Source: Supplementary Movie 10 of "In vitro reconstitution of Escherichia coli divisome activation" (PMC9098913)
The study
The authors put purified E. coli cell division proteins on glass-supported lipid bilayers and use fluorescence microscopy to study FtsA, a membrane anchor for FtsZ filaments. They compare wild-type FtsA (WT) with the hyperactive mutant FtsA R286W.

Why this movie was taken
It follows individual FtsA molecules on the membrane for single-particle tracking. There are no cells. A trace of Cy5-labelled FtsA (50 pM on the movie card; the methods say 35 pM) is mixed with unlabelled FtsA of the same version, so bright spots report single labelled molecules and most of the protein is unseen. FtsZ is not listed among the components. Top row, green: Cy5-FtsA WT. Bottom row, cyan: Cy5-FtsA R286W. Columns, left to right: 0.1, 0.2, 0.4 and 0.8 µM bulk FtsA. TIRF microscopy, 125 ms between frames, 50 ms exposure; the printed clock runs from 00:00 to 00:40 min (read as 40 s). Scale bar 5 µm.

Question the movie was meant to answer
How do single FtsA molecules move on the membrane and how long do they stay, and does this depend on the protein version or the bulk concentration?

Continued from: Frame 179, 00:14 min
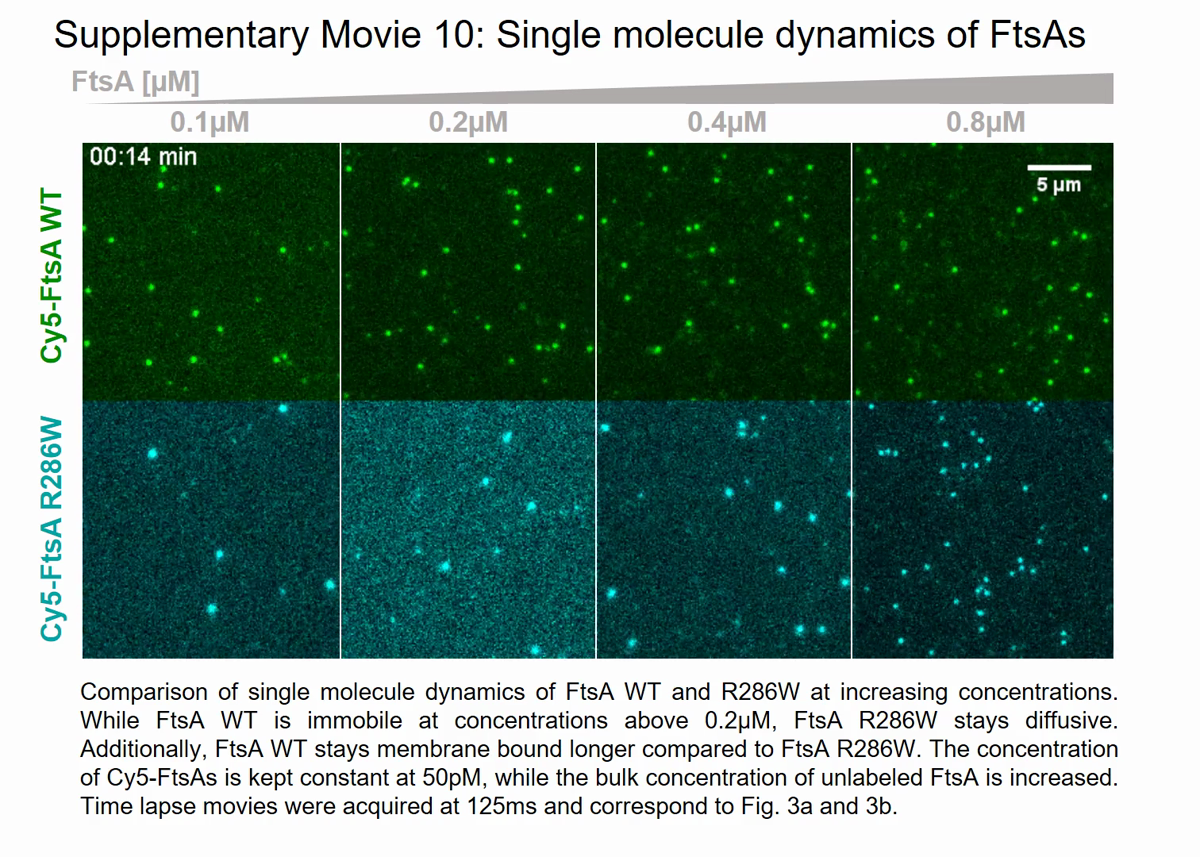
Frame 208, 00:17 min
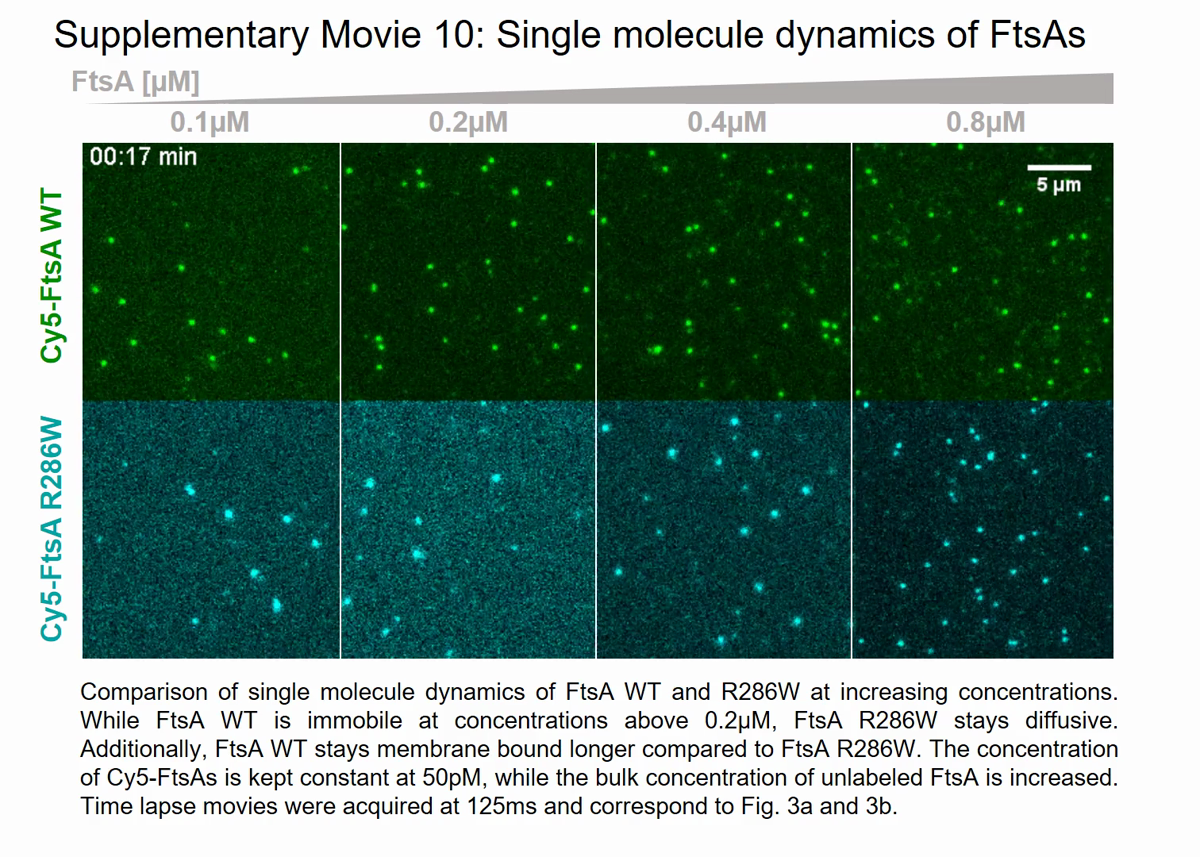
FtsA WT again shows graded anchoring over these three seconds or so. At 0.4 and 0.8 µM most labelled molecules still hold their sites, and the losses look slower than before, as expected for subunits in large, barely moving assemblies. At 0.2 µM several stay within about a micron, and a tight group forms and holds for over a second. Even at 0.1 µM one site stays occupied throughout and two newer molecules barely move for about two seconds, so small oligomers may already hold.

R286W at 0.1 µM swings from three or so molecules to about nine in a second, again with jumps too large to link. At 0.4 µM nearly all rearrange without clear net loss; at 0.8 µM a little over half hold. At 0.2 µM the bright molecules briefly vanish, leaving faint ones, several of them in a row for a moment. A linear bilayer defect could line them up, but those that can be followed drift independently by a few tenths of a micron, which fits slow molecules passing through a chance alignment better than a fixed pattern.

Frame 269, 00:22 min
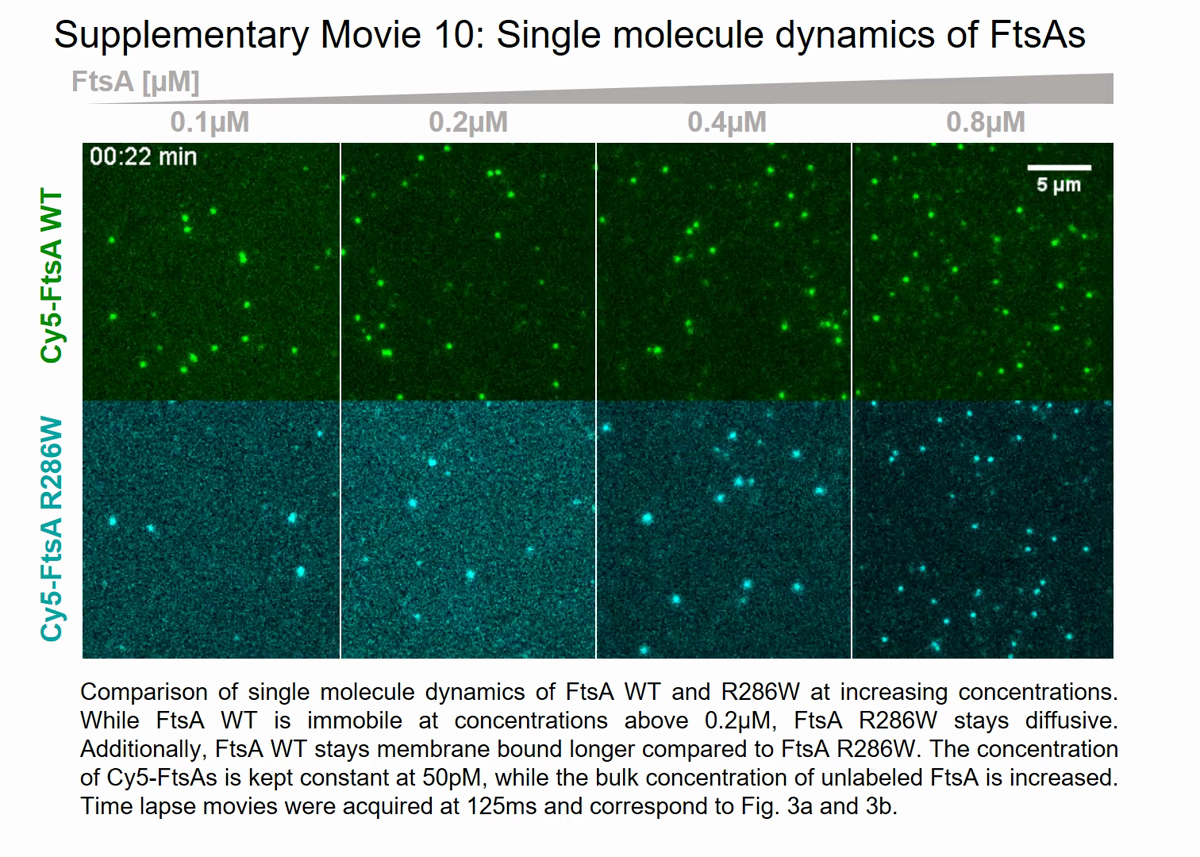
FtsA WT keeps its graded anchoring over these five seconds or so, with 0.2 µM still in between. There, a loose group of three molecules grows to about five and then shows four, while its members creep or exchange within roughly 2 µm; an unlabelled patch may recruit or retain them, though chance encounters could look similar. At 0.4 µM most molecules keep their sites, including the tight group, and at 0.8 µM many do, so losses remain slow. At 0.1 µM one site stays occupied throughout while nearly everything around it changes, probably marking a small oligomer or a bilayer defect.

R286W at 0.1 µM repeatedly loses and regains molecules, but one site holds a molecule for about two seconds while others vanish: even the sparse mutant can pause. At 0.2 µM bright molecules fade to almost none, then return to three. At 0.4 µM most rearrange without net loss, and at 0.8 µM some seem held, which argues for exchange rather than progressive bleaching.

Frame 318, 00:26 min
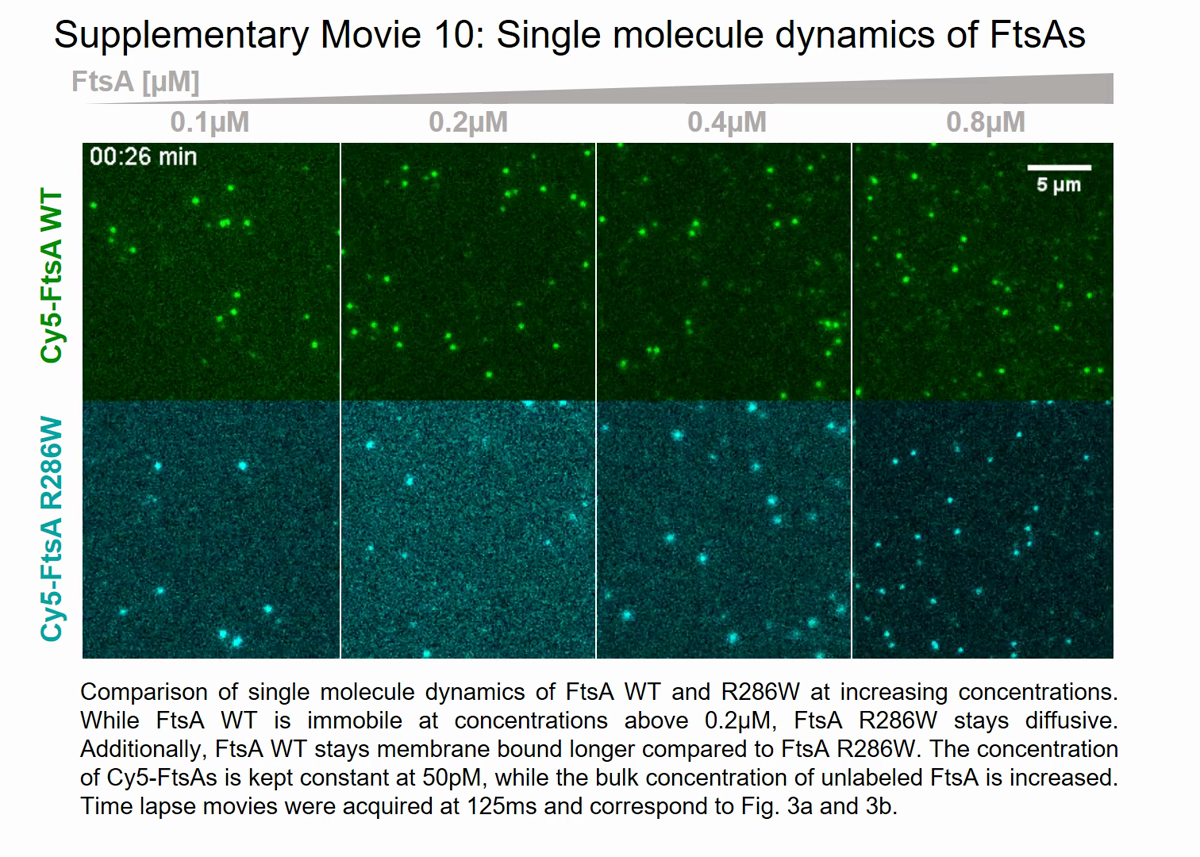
FtsA WT at 0.2 µM behaves like small assemblies creeping independently. The five or so molecules that bunched to within a micron or two drift apart in small, followable steps to span about 4 µm, while a pair nearby and a lone molecule above them stay within about a micron. This weakens my suggestion of a shared patch; chance convergence fits better. At 0.4 µM many WT molecules hold their sites, including the tight group and a second close pair, and at 0.8 µM many do too. The few losses are partly matched by new molecules, consistent with slow subunit exchange as well as bleaching. Even at 0.1 µM, one molecule barely moves for about three seconds amid rearrangement, so a small oligomer may suffice to hold it.

R286W at 0.1 µM drops to about three molecules, then rebounds to around eight within a second, so arrivals remain brisk. At 0.4 µM its loose group disperses and nearly every position changes; at 0.8 µM a minority of sites stay occupied. Crowding still delays the mutant without locking it down.

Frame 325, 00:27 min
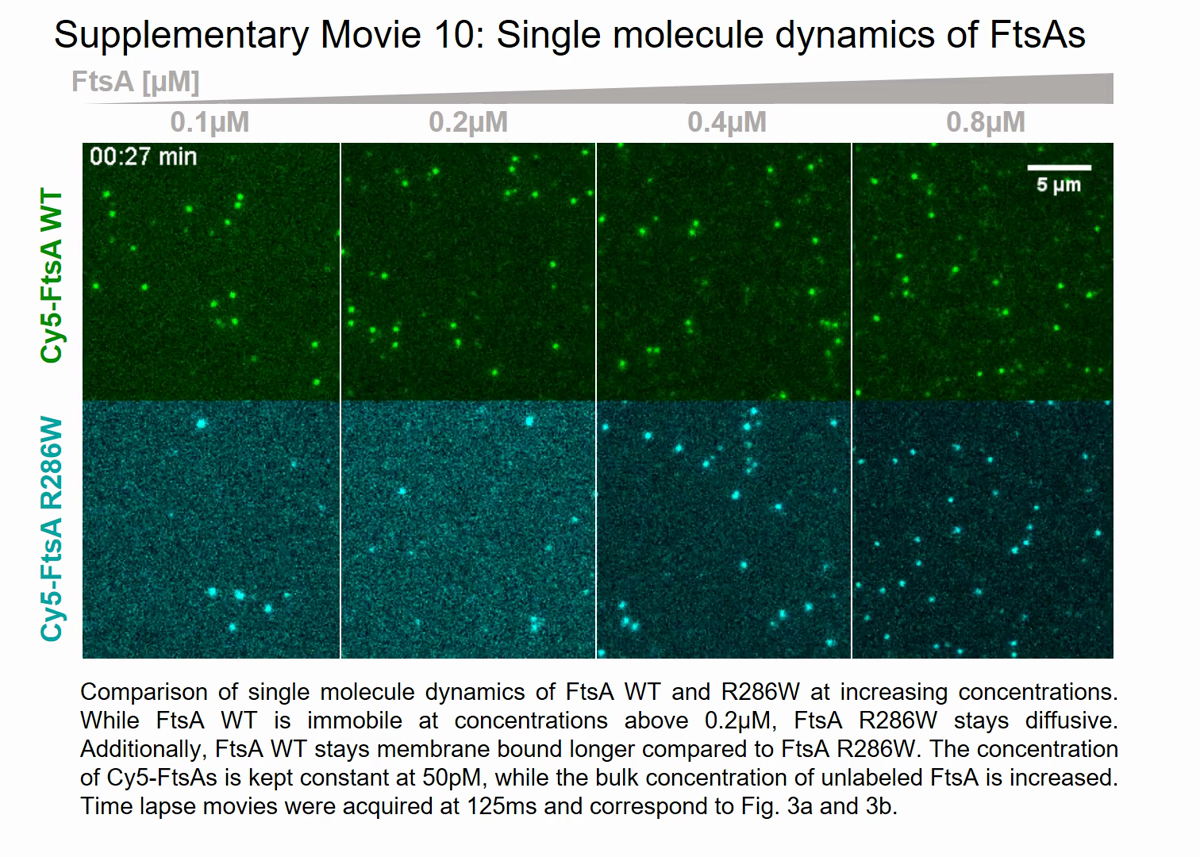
FtsA R286W at 0.8 µM is largely held over this second or so: most labelled molecules stay within about half a micron, their spots tighter than at lower concentrations. Only a minority stayed over the previous four seconds, so crowding contacts probably last seconds before breaking. "Not locked down" still holds for longer times, but the short-term pauses are widespread.

At 0.4 µM nearly all the mutant molecules rearrange, though two or so sites remain occupied. At 0.1 µM one molecule holds its site throughout while others gather within about 4 µm, then spread; a small oligomer or bilayer defect could hold it, and the gathering may be chance. At 0.2 µM faint molecules linger, creeping by up to about half a micron, while bright molecules relocate by microns.

FtsA WT at 0.4 µM barely moves, with few losses and arrivals, and many molecules hold at 0.8 µM. At 0.2 µM several creep by less than a micron. At 0.1 µM WT molecules land and pause while a few neighbours hold, so even sparse WT is slower than the mutant.

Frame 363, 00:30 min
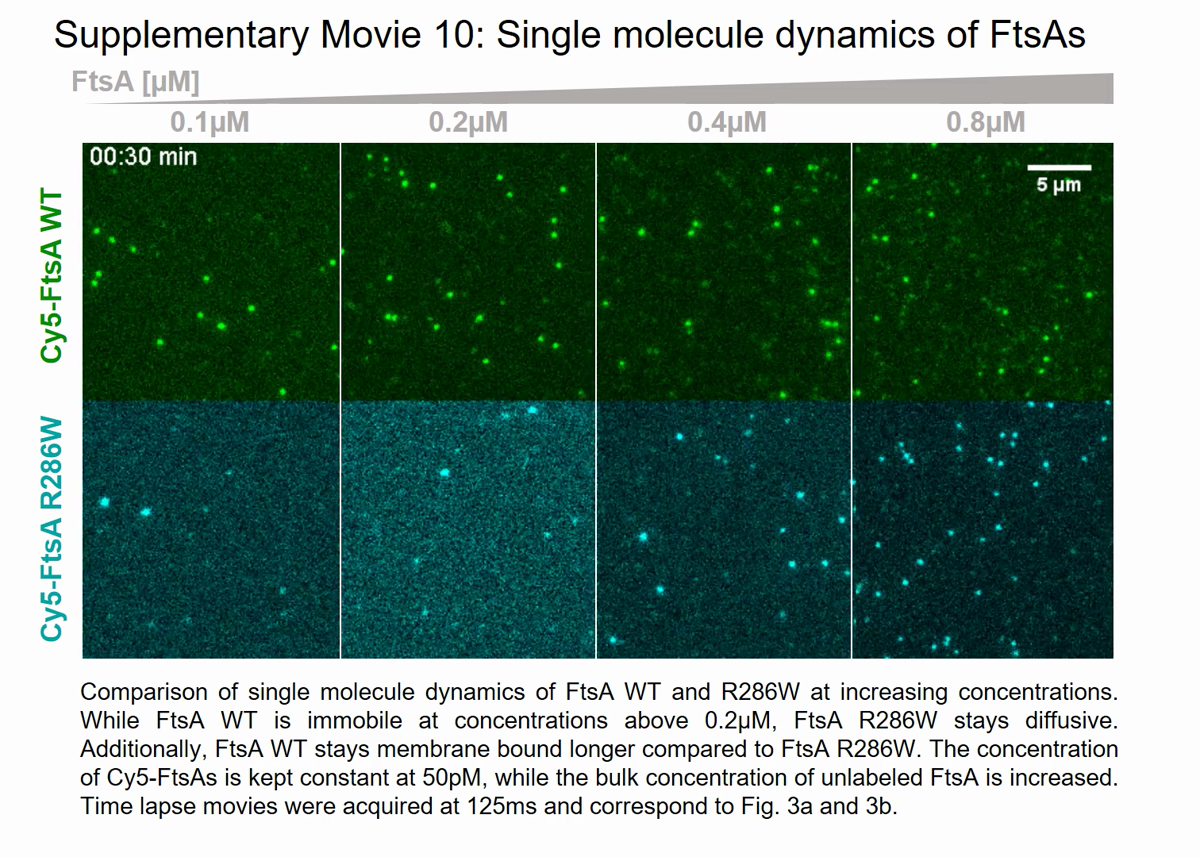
FtsA WT at 0.4 µM stays almost locked over these three seconds or so. Most molecules hold their sites, including the tight group, but one close pair is lost, consistent with slow subunit release or bleaching. Many WT molecules also hold at 0.8 µM. At 0.2 µM one creeps by under half a micron while its neighbours shift further. At 0.1 µM one stays put throughout while a newcomer settles close by, so sparse WT can still be retained, probably in small oligomers.

R286W at 0.2 µM again keeps its faint molecules while bright ones pass through. Several of the faint ones creep about a micron in different directions, so a fixed imaging pattern or rigid defect is unlikely; they may be small, slow mutant assemblies. At 0.1 µM bright molecules fluctuate in number and end as two or three, while one faint molecule stays within about half a micron throughout. At 0.4 µM most rearrange. At 0.8 µM roughly half keep their sites as others gather, suggesting crowding contacts of mixed lifetime.

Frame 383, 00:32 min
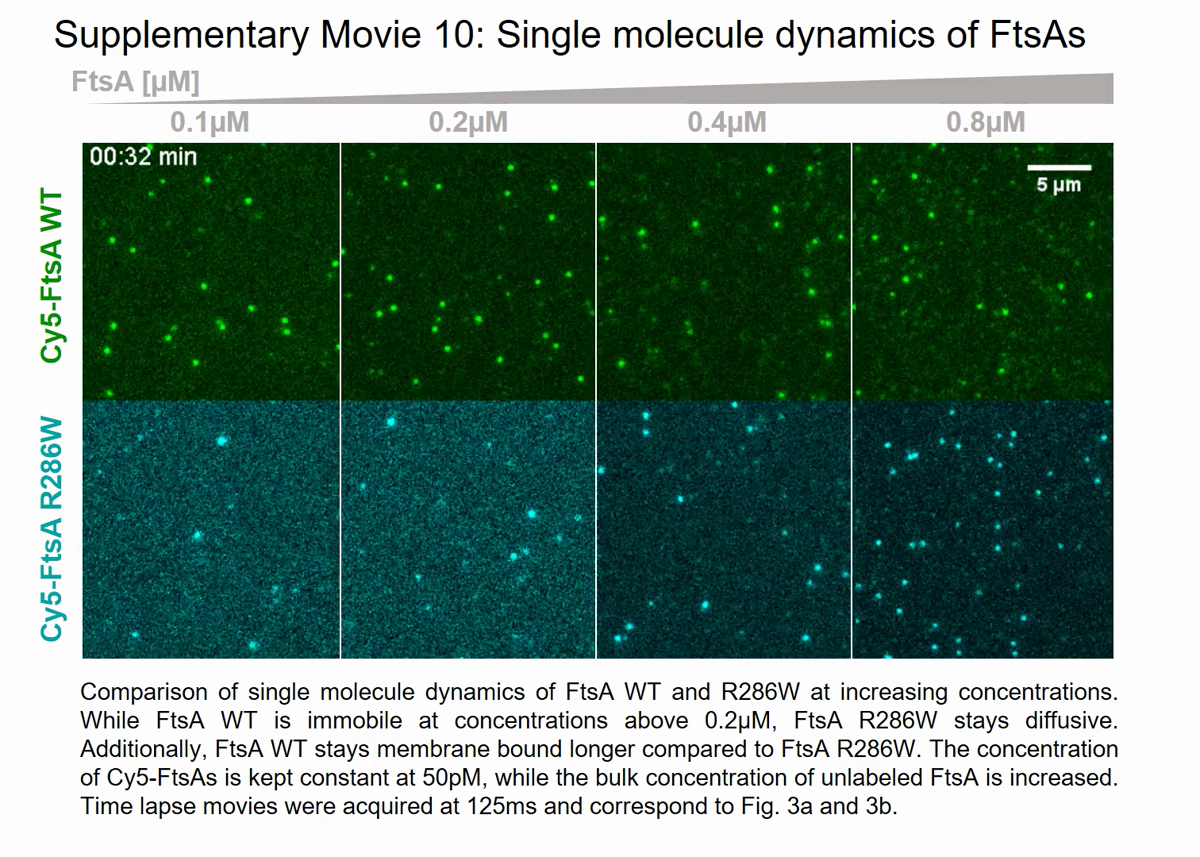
FtsA WT can clearly be retained even at 0.1 µM. Over these two seconds or so, at least four molecules hold or barely drift, while others leave and a newcomer settles and gains a close partner. Another site empties, then shows signal again, through blinking or reuse of a small unlabelled oligomer. At 0.2 µM a close pair creeps apart to about a micron and another molecule drifts similarly, so they probably ride separate small assemblies. At 0.4 µM most WT molecules stay fixed, although the tight group and a close pair each lose a member; 0.8 µM also keeps many.

R286W at 0.1 and 0.2 µM swings repeatedly between about one bright molecule and four or so, showing brisk exchange or movement. At 0.2 µM a faint site wanders within a micron and flickers, supporting a slow mutant assembly. At 0.4 µM nearly all rearrange without clear depletion. At 0.8 µM about seven in ten bright molecules keep their sites, consistent with crowding contacts lasting seconds.

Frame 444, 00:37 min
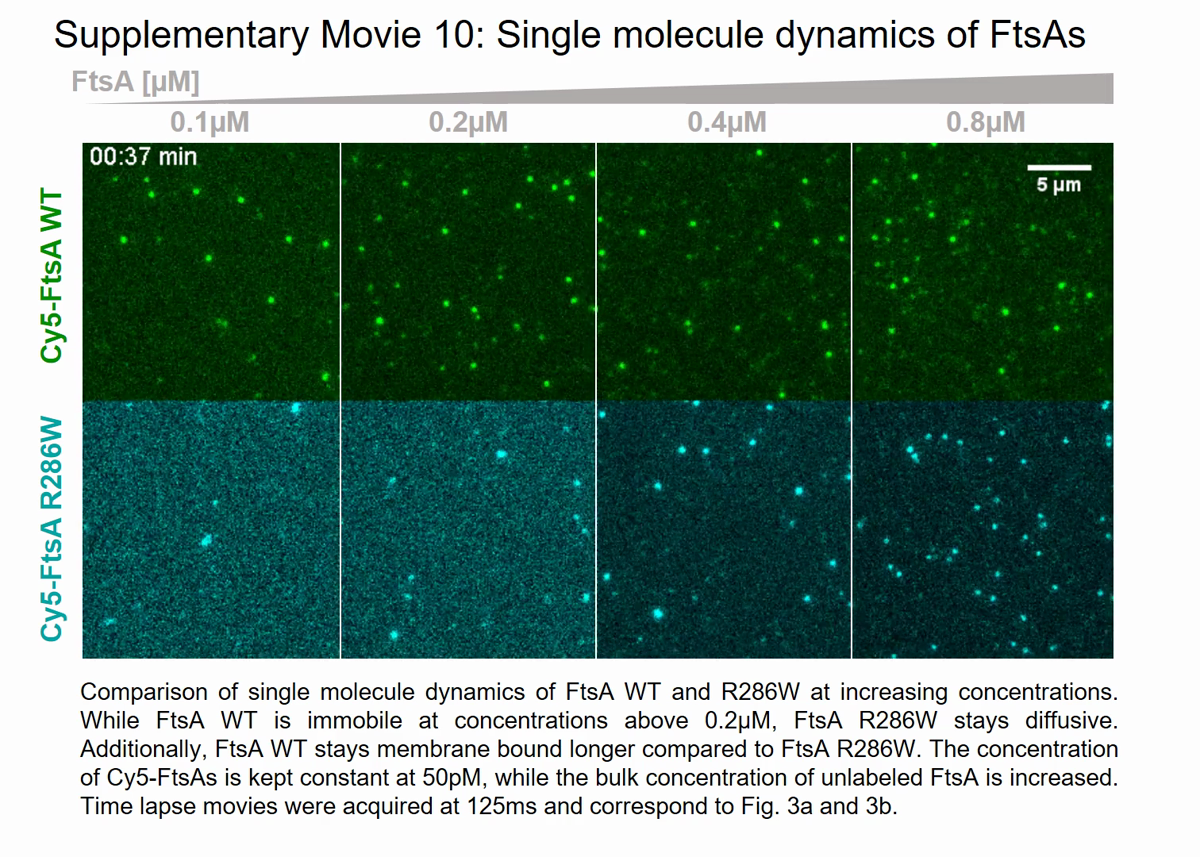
FtsA WT at 0.8 µM shows that a long-lived assembly still accepts new subunits. Over about five seconds most bright molecules hold their sites, one or two are lost and several bright ones appear, so binding at least keeps pace with detachment and bleaching, and the earlier thinning has levelled off. At 0.4 µM most WT molecules stay fixed, though a close pair loses one member. At 0.2 µM three neighbouring sites creep by about a micron or less over the last three seconds, as small, slow assemblies would. At 0.1 µM a molecule that had held one site since the start of the movie vanishes at about 00:35 between one exposure and the next, at full brightness until then. A single-step loss like this is what one molecule unbinding or bleaching should give, and it means sparse WT can be held for half a minute or more. Another long-occupied site stays filled but flickers.

R286W at 0.1 µM gives its clearest evidence for exchange: bright molecules fall to none within a second, then return, too fast for lateral diffusion to clear a field about 20 µm wide. At 0.2 µM two faint molecules pause near each other as bright ones come and go. At 0.4 µM nearly all rearrange with similar numbers bound, and at 0.8 µM about a quarter to a third of sites stay occupied, probably through reversible crowding contacts.

